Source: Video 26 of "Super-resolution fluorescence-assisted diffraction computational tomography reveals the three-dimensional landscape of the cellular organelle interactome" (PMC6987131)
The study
The authors build a microscope that combines label-free 3D optical diffraction tomography (ODT), which maps refractive index, with 2D super-resolution fluorescence. They use it to follow organelles and their contacts in living cells, mainly COS-7 (monkey kidney) cells.

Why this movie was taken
It belongs to a set following small vacuoles, which the authors call dark-vacuole bodies, and their neighbours. It is one of two movies of the same vacuole in focal planes 0.68 µm apart; which plane is shown here is judged from the frames, as the caption gives only a number. There is no fluorescent label. Grey level is the refractive index difference (Δn, -0.013 black to 0.027 white). In the paper's ODT images, dark-vacuole bodies are darker than the cytosol, lipid droplets are the brightest spots, mitochondria are worm-like, and lysosomes are larger and less bright than droplets. Single panel, one Z plane, one frame every 5 s, clock in min:s, 00:00 to 04:05. Scale bar 1 µm.

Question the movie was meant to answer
How do a dark vacuole and the organelles around it behave relative to each other over time in this plane?

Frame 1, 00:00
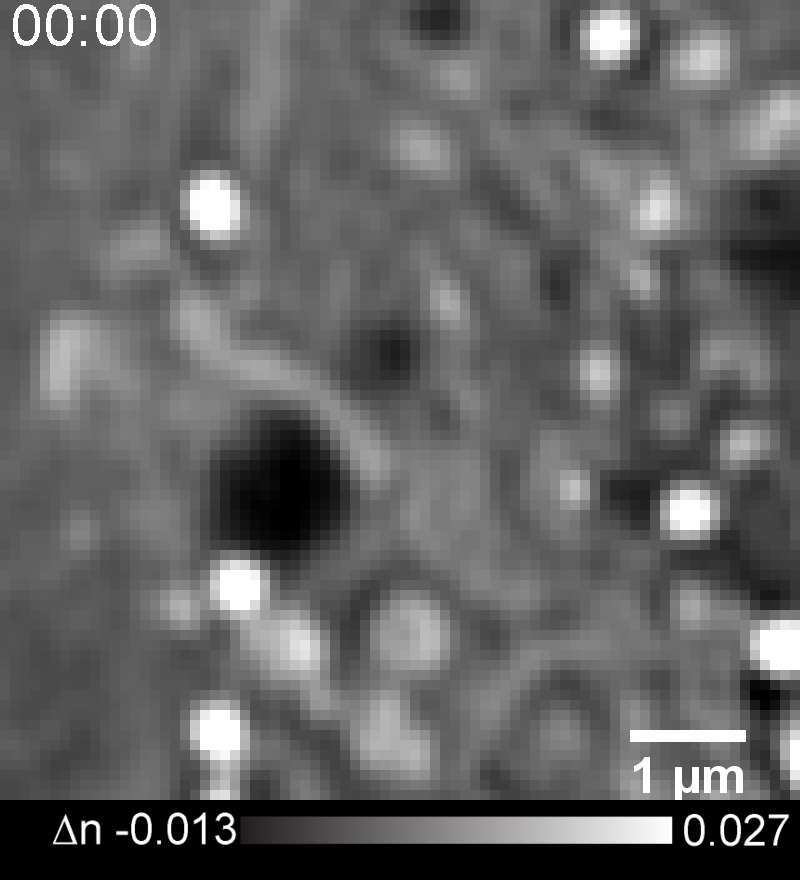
The cytoplasm of this living cell, probably a COS-7 cell, is crowded with organelles that differ in how much solid material they hold, and refractive index alone separates them. The dark vacuole, about 1.2 µm across, lies well below the surrounding cytosol in index, so its lumen must be dilute and watery, with little protein or lipid. Its origin can't be read from this contrast; a swollen endosomal compartment is one guess. Densely packed neutral lipid makes the droplets the brightest bodies, and one abuts the vacuole's lower edge. A worm-like mitochondrion about 2 µm long drapes over the vacuole's upper side, following its curve, while a smaller dark body sits across the mitochondrion. The rounder, moderately dense bodies below are probably lysosomes.

In other work, organelles travel on microtubules with kinesin and dynein motors, while tether proteins hold membranes at contact sites. The movie asks whether these neighbours stay with the vacuole, move with it or pass by. At this moment the vacuole is round and close to both mitochondrion and droplet, but one plane at one time can't distinguish tethering from chance crowding. Lasting association while the partners move would favour tethering. Dark patches beside the brightest droplets may be reconstruction artefacts rather than vacuoles.

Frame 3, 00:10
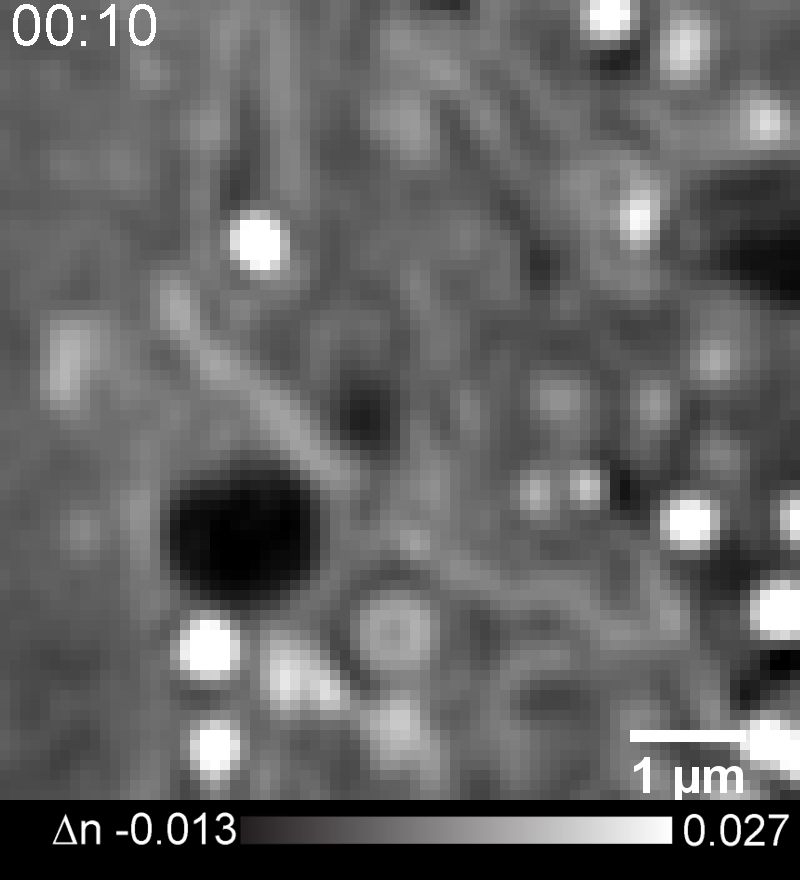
The vacuole moves through the cytoplasm and its lower droplet travels with it, the vacuole ending about 0.5 µm and the droplet about 0.6 µm further toward lower left in 10 s. The elongated dense body to the left stays put and the round probable lysosome moves little, so this isn't whole-cell drift. Yet the step isn't selective either: the smaller dark body, the upper droplet and the dense body beside the lower droplet also descend by about 0.3–0.5 µm. Local flow or a cytoskeletal pull could carry all of them, so the shared move tests a tether poorly. The pair isn't rigid: the vacuole makes most of its shift first and the droplet catches up, staying close to its lower edge while a gap opens to the dense body on the droplet's other side. The vacuole could also be pushing the droplet ahead of it.

As the vacuole slides out from under it, the mitochondrion straightens within 5 s, its lower end still near the vacuole's shoulder. The earlier curve was probably a strain imposed by the vacuole, though pulling by motors on the mitochondrion could also straighten it. The pair's average of about 0.05–0.06 µm/s is slow for a sustained motor run.

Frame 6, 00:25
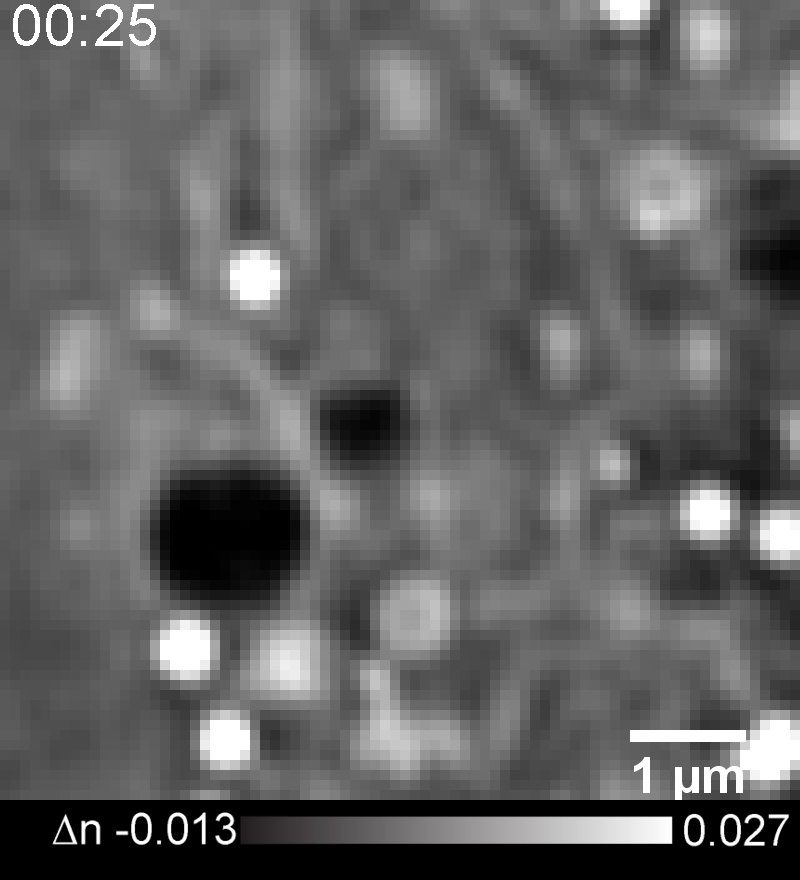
The vacuole has all but stopped, drifting only about 0.1 µm further left in 15 s, and the droplet stays at its lower edge. The pairing outlasting the move mildly favours attachment, but with so little motion it isn't a strong test. The round probable lysosome shifts about 0.2 µm the opposite way, so these bodies still move independently.

The mitochondrion bends again by 00:20, bowing around the vacuole's upper right side although the vacuole hasn't moved back. That weakens my earlier idea that the vacuole's position alone imposed the curve; motors, cytoskeletal forces or a membrane contact may be shaping it. It now passes between the vacuole and the smaller dark body, which grows steadily darker and sharper-edged while hardly moving sideways. That body is probably a second vacuole rising or sinking into this plane, though swelling is possible.

The dense body beside the droplet goes from elongated to compact by 00:20, through rotation, separation of two touching bodies or a focal shift. Farther right, tubules, probably mitochondria, rearrange into a new arch.

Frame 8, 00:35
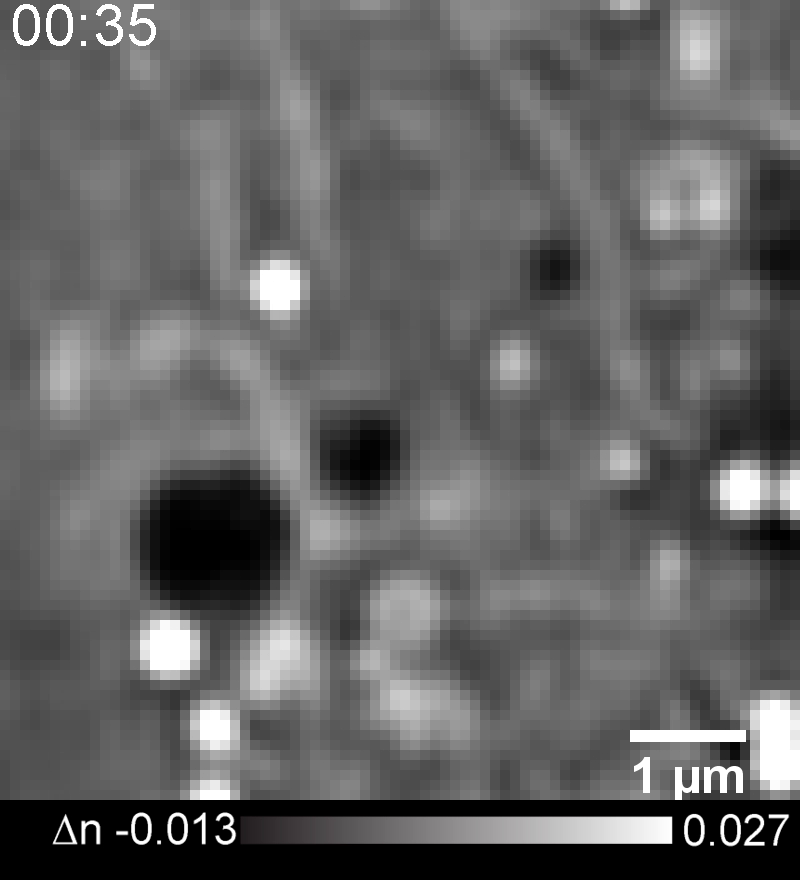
The vacuole and its lower droplet stay paired, creeping together about 0.15 µm further left over 10 s, while the smaller dark body travels about 0.25 µm downward, mostly after 00:30. That body is now clearly as dilute as a vacuole; it pales in the paired plane 0.68 µm away over the same interval, so it is moving into this plane rather than swelling. The mitochondrion still runs between the two vacuoles; its upper end settles into a hook while its lower part keeps to the large vacuole's shoulder, so this contact also persists, though one plane cannot show whether it is tethered.

Above, another droplet shifts about 0.2 µm rightward with the two tubules, probably mitochondria, flanking it. Their opposite motion to the vacuole pair suggests local cytoskeletal forces move small groups of organelles separately. Farther right, the smallest dark body, about 0.4–0.5 µm wide and only faint here until now, darkens in place beside a long tubule. In the paired plane it is vacuole-dark throughout, so it is a small vacuole coming partly into this plane. The ring-like body, perhaps a lysosome, now shows two dense spots on its rim. The arch noted earlier has already dispersed, through remodelling or movement out of focus.

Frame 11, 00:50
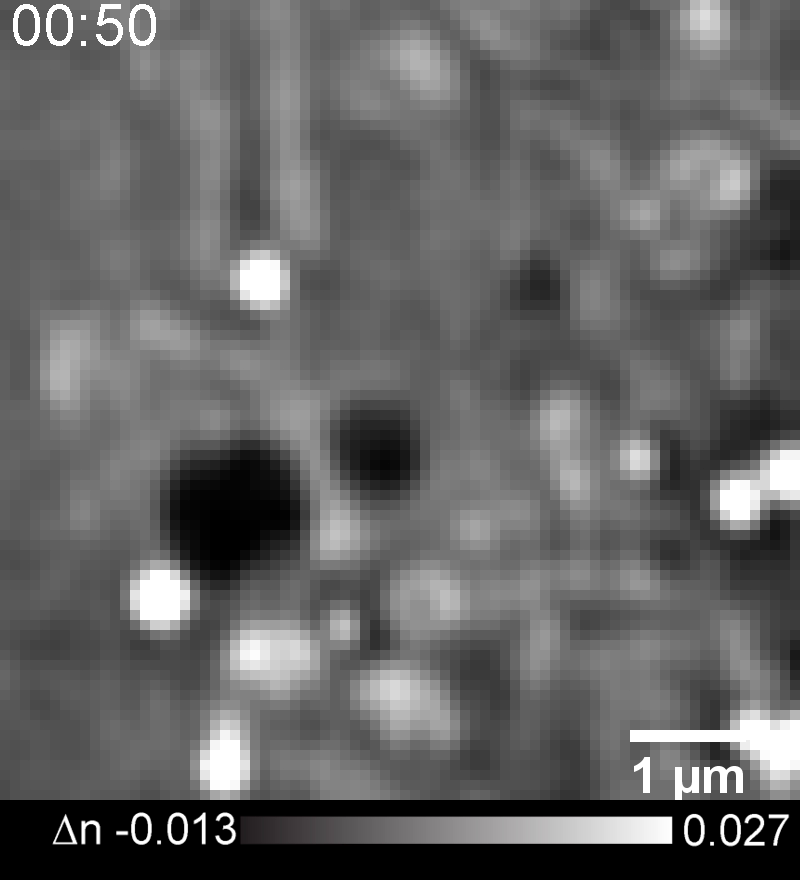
The vacuole reverses course and its lower droplet follows. Between 00:40 and 00:50 the vacuole moves about 0.3 µm toward upper right, and the droplet rises about 0.4 µm, much of it in the last 5 s. A droplet merely pushed ahead should have been left behind, so this favours attachment or a shared pull over the pushing idea. The vacuole also loses its roundness, drawing out toward the droplet and flattening on its lower right. Tension at the contact could shape it, but so could cytoskeletal pressure or a tilt through the plane.

The nearby dense body turns from upright to sideways without following, so the association remains selective. The mitochondrion keeps to the vacuole's upper right side as its hook opens out. The second vacuole shifts only about 0.15 µm.

Farther right, the smallest dark body fades as the long tubule beside it breaks up in this plane. Movement out of focus probably explains both, though mitochondrial fission can't be excluded.

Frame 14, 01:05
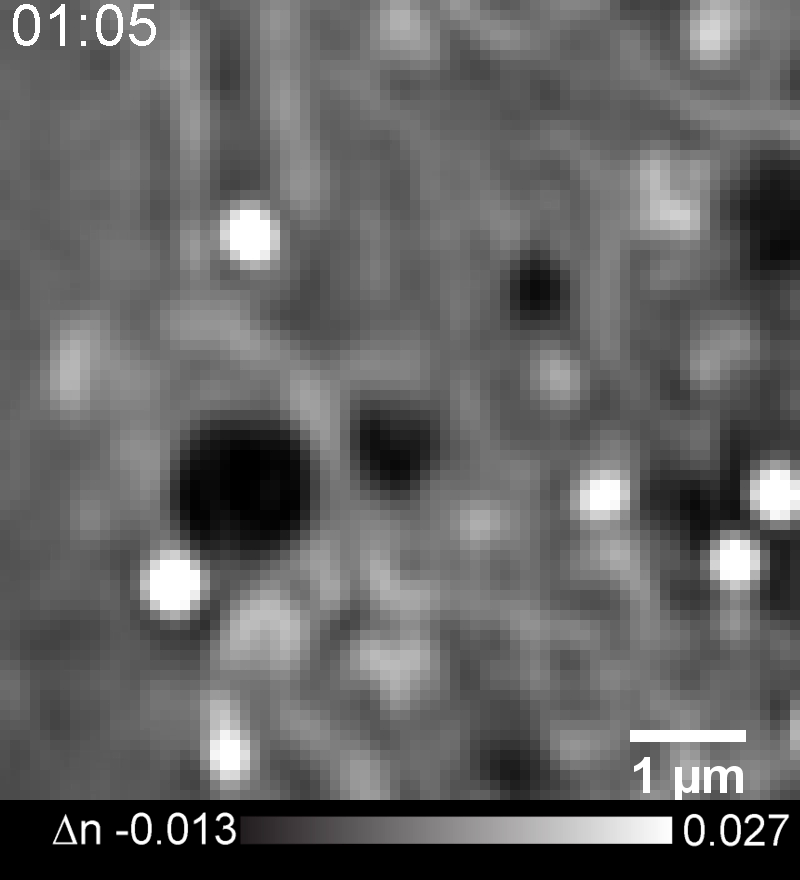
The vacuole springs back to a circle by 00:55 and stays round, while its droplet remains at its lower left edge. The earlier distortion was therefore brief, so neither a transient force nor tilt is excluded, and contact doesn't require a visibly deformed membrane. The pair creeps about 0.2 µm up and right, but the nearby dense body and a probable lysosome also rise by 0.2–0.3 µm, so shared local movement could explain this step and it tests tethering poorly. The mitochondrion still runs between the two vacuoles; the second loses its roundness and pales slightly by 01:05, probably leaving focus.

Above, a tubule tip draws back about 0.3 µm, mostly by 01:00, then the neighbouring droplet moves 0.4 µm the same way in 5 s, perhaps under related cytoskeletal pulling. Farther right, two touching droplets separate, so that contact was temporary. The smallest dark body darkens again in place as a tubule reappears beside it, favouring focal movement over mitochondrial fission.

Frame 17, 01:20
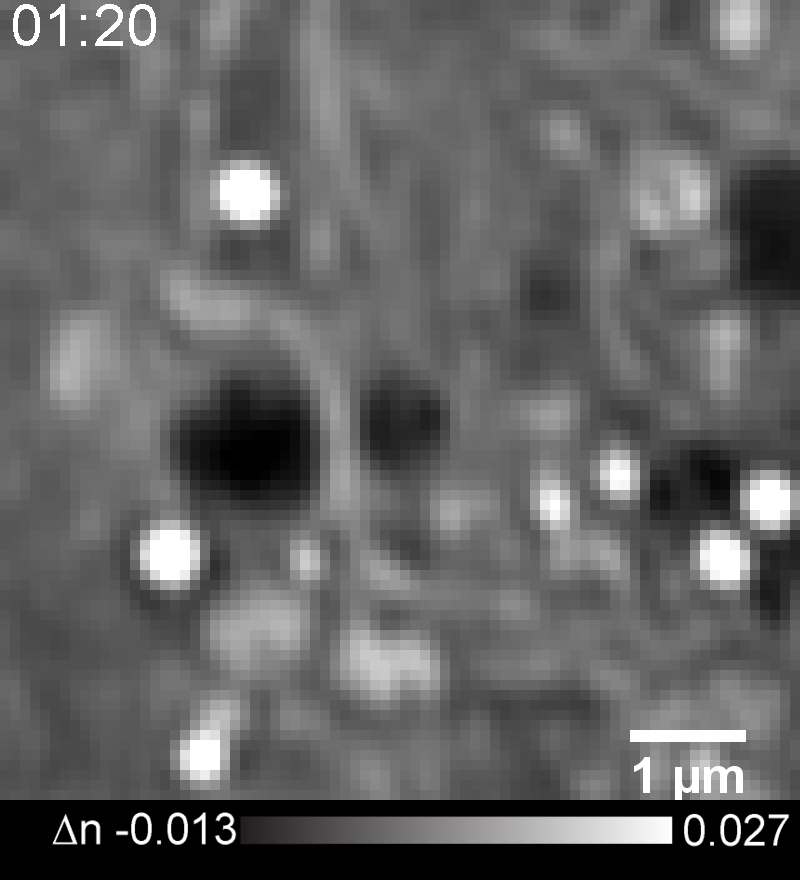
The vacuole climbs again and its droplet goes with it, while the dense body and probable lysosome below end almost where they began. By 01:15 the vacuole has moved about 0.4 µm toward upper right, then it slips back left, and the droplet reverses with it in the last 5 s. This selective net rise, about 0.35 µm for the vacuole and 0.25 µm for the droplet, restores some support for a link. But their centres part from 1.0 to 1.2 µm at 01:10 and a thin gap remains, so any link is flexible. The vacuole's section also shrinks here from about 1.23 to 1.15 µm and turns uneven, while in the paired plane it widens slightly and stays round, so the vacuole is shifting toward that plane rather than shrinking.

The mitochondrion moves too, arching over the vacuole and down its right side as an unbroken tubule. The second vacuole pales at 01:15, then partly returns, doing the opposite in the paired plane, so it too bobs in focus.

Farther right, one droplet resolves into two, about 0.6 µm apart by 01:20, probably overlapping droplets separating. The smallest dark body fades again, yet the tubule beside it persists, so the two needn't share focal movement.

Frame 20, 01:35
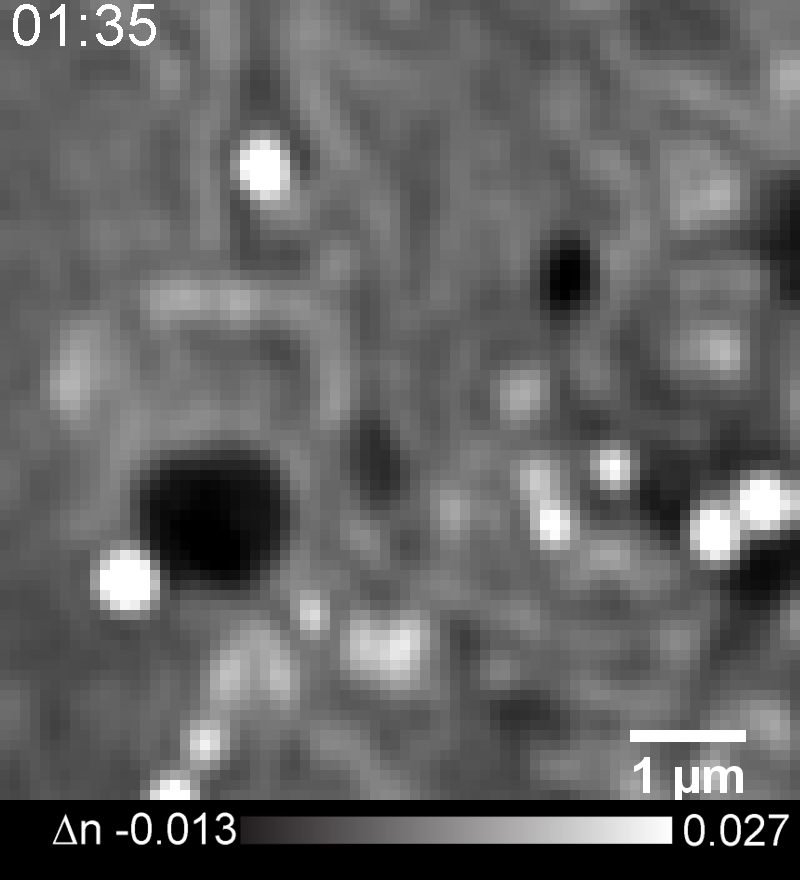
The vacuole reverses again, travelling about 0.7 µm toward lower left, and the gap to its droplet closes. The droplet first slides left while the vacuole descends onto it, then both move down and left together after 01:30. A vacuole pressing on the droplet would explain this as well as a tether, unlike the rise at 00:50. The second vacuole, a nearby dense spot and the dense body below also descend, so shared cytoskeletal movement or flow probably contributes. The probable lysosome resists it, and the upper droplet jumps the opposite way after 01:30.

The mitochondrion stays behind: its arch squares off and about 1 µm separates it from the vacuole's top. Its curve therefore doesn't need the vacuole beneath, and their close apposition there was temporary. Its lower part fades from this plane, while the second vacuole narrows and pales, probably leaving focus.

Farther right, the smallest dark body darkens to vacuole-like index near its old position, supporting a vacuole bobbing through focus, though swelling remains possible.

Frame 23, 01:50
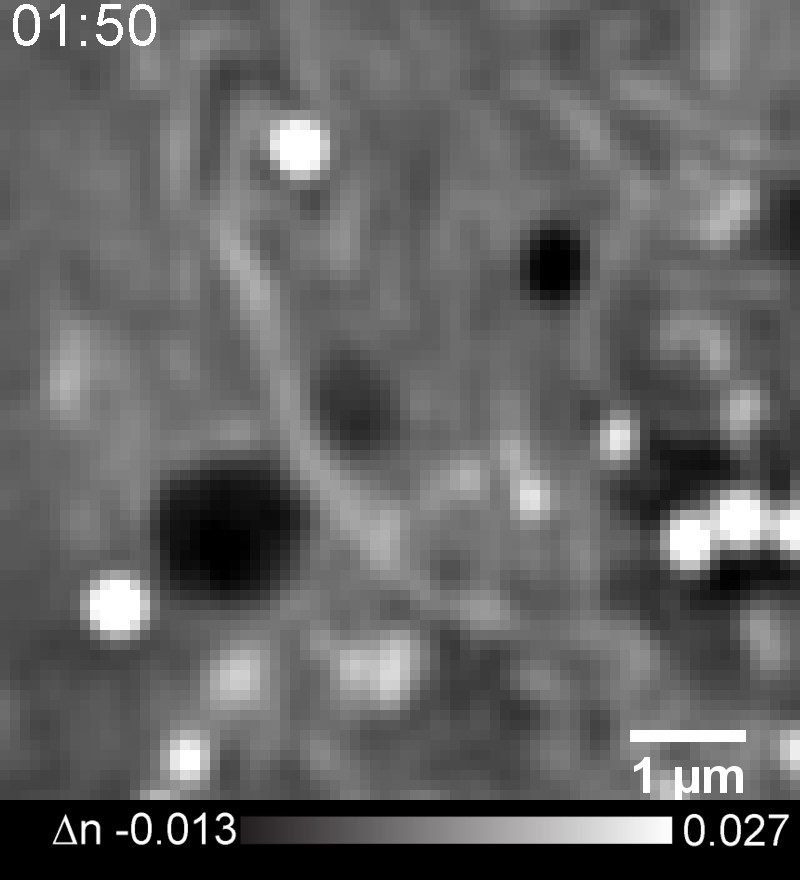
The mitochondrion gives up its squared arch and pulls into a long diagonal tubule, once more touching the vacuole's upper right side. At 01:40 the arch meets a tubule descending beside the upper droplet, forming a Y. By 01:45 the arch's left arm is gone, and by 01:50 one tubule about 4 µm long continues past the vacuole. Membrane fusion could join them, but overlap or a tubule tilting into focus would look the same. The vacuole itself shifts only about 0.2 µm, so the renewed contact comes mostly from the mitochondrion's reshaping, probably under cytoskeletal tension.

Between 01:45 and 01:50 the vacuole slips right while its droplet keeps creeping down and left, reopening a gap of roughly 0.2 µm. Any tether must be loose, or lie outside this plane.

The second vacuole climbs about 0.45 µm and broadens but stays pale here, while in the paired plane it darkens. It is therefore centred in that plane rather than returning to this one. The large vacuole doesn't follow its climb, so these two move independently though the same mitochondrion passes between them.

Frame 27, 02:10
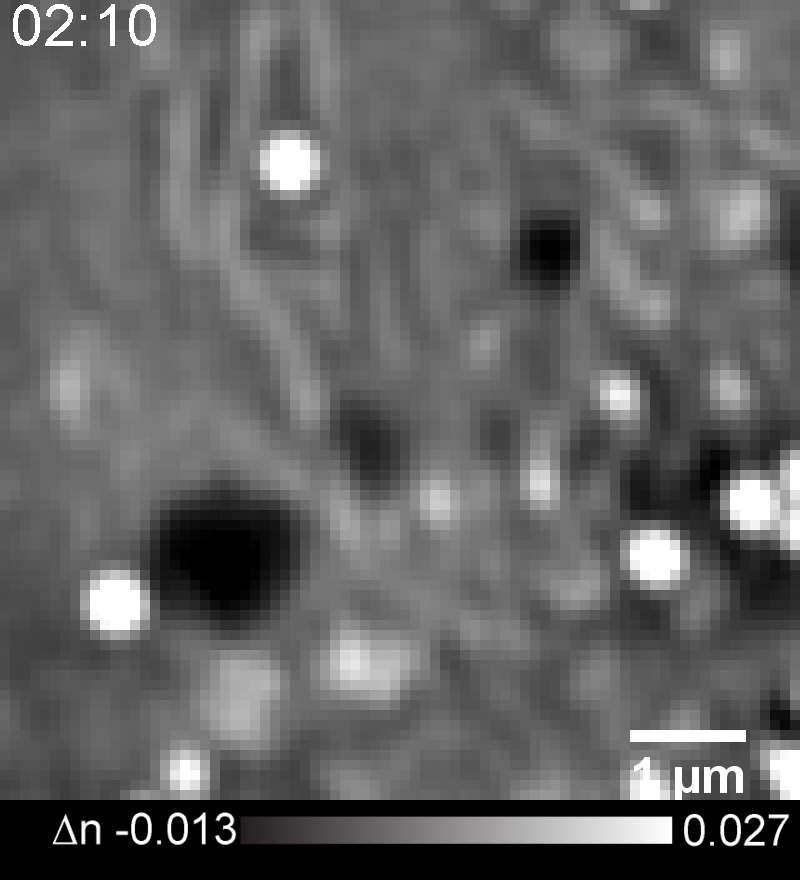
The vacuole settles back onto its droplet. It sinks about 0.2 µm, mostly between 02:00 and 02:05, while the droplet stays almost still and the gap closes. This time the vacuole does the approaching, so the contact can be lost and regained; a loose tether or confinement in the same crowded space would both allow that.

The long mitochondrion stops being continuous in this plane. By 02:05 it thins above the vacuole, and by 02:10 the upper part ends in a tip near the second vacuole, while a fainter tubule still lies along the large vacuole's shoulder. Fission is possible, but tilting out of focus, or two overlapping tubules separating, is just as plausible. The second vacuole descends steadily by about 0.3 µm.

Farther right, lipid droplets line up in a chain until 02:00. By 02:05 the leading droplet stands apart, with about 0.9 µm between centres by 02:10. Either its neighbour retreated or it left the plane; fusion can't be excluded.

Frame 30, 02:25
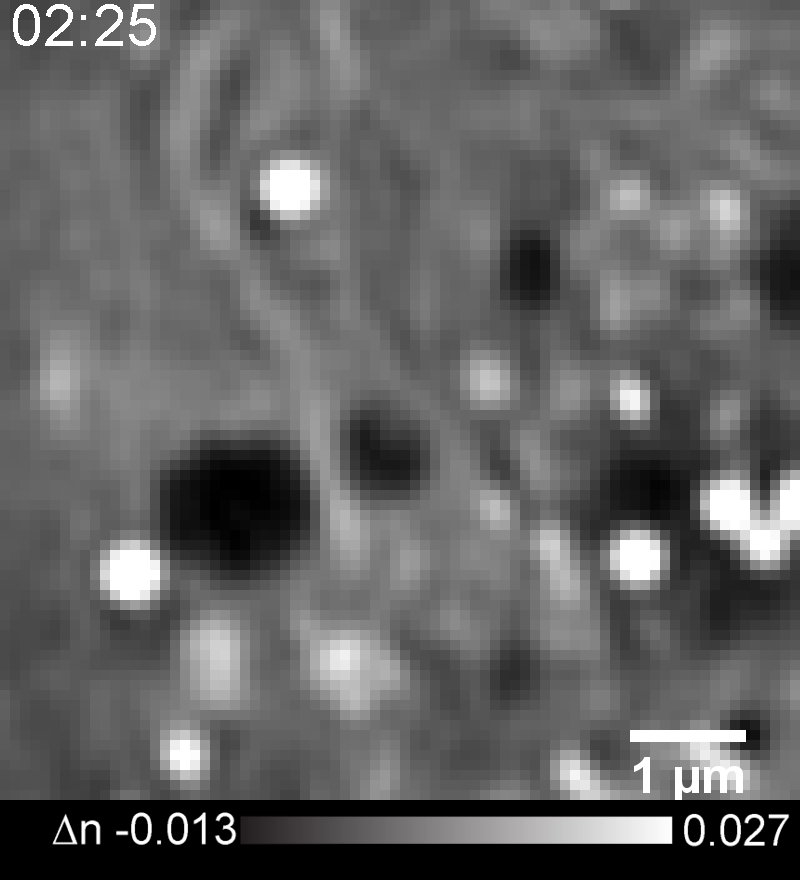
The vacuole pulls briefly away from its droplet, and the droplet follows with a delay. The vacuole climbs about 0.3 µm by 02:15 while the droplet barely moves, stretching their centres from 1.0 to nearly 1.3 µm. The droplet then shifts up and right by 02:20, restoring the 1.0 µm spacing, and both end higher by 02:25. A trailing droplet isn't being pushed, so a compliant link or shared pull fits better, but for that moment the surfaces stand roughly 0.3–0.4 µm apart, too far for a close membrane contact. The dense body below also rises about 0.3 µm, so local flow or cytoskeletal movement could carry all three.

The mitochondrion is continuous again by 02:15, running between the two vacuoles, so its break at 02:10 was probably a tilt out of focus rather than fission, though rapid refusion isn't excluded. It stays against the large vacuole as the vacuole climbs. The second vacuole darkens and rounds by 02:25 with little sideways movement, again consistent with returning to focus.

Farther right, the tubules beside the smallest dark body curl into a C by 02:15, then a beaded ring. A mitochondrion may be looping, but separate bodies crossing the plane could mimic this.

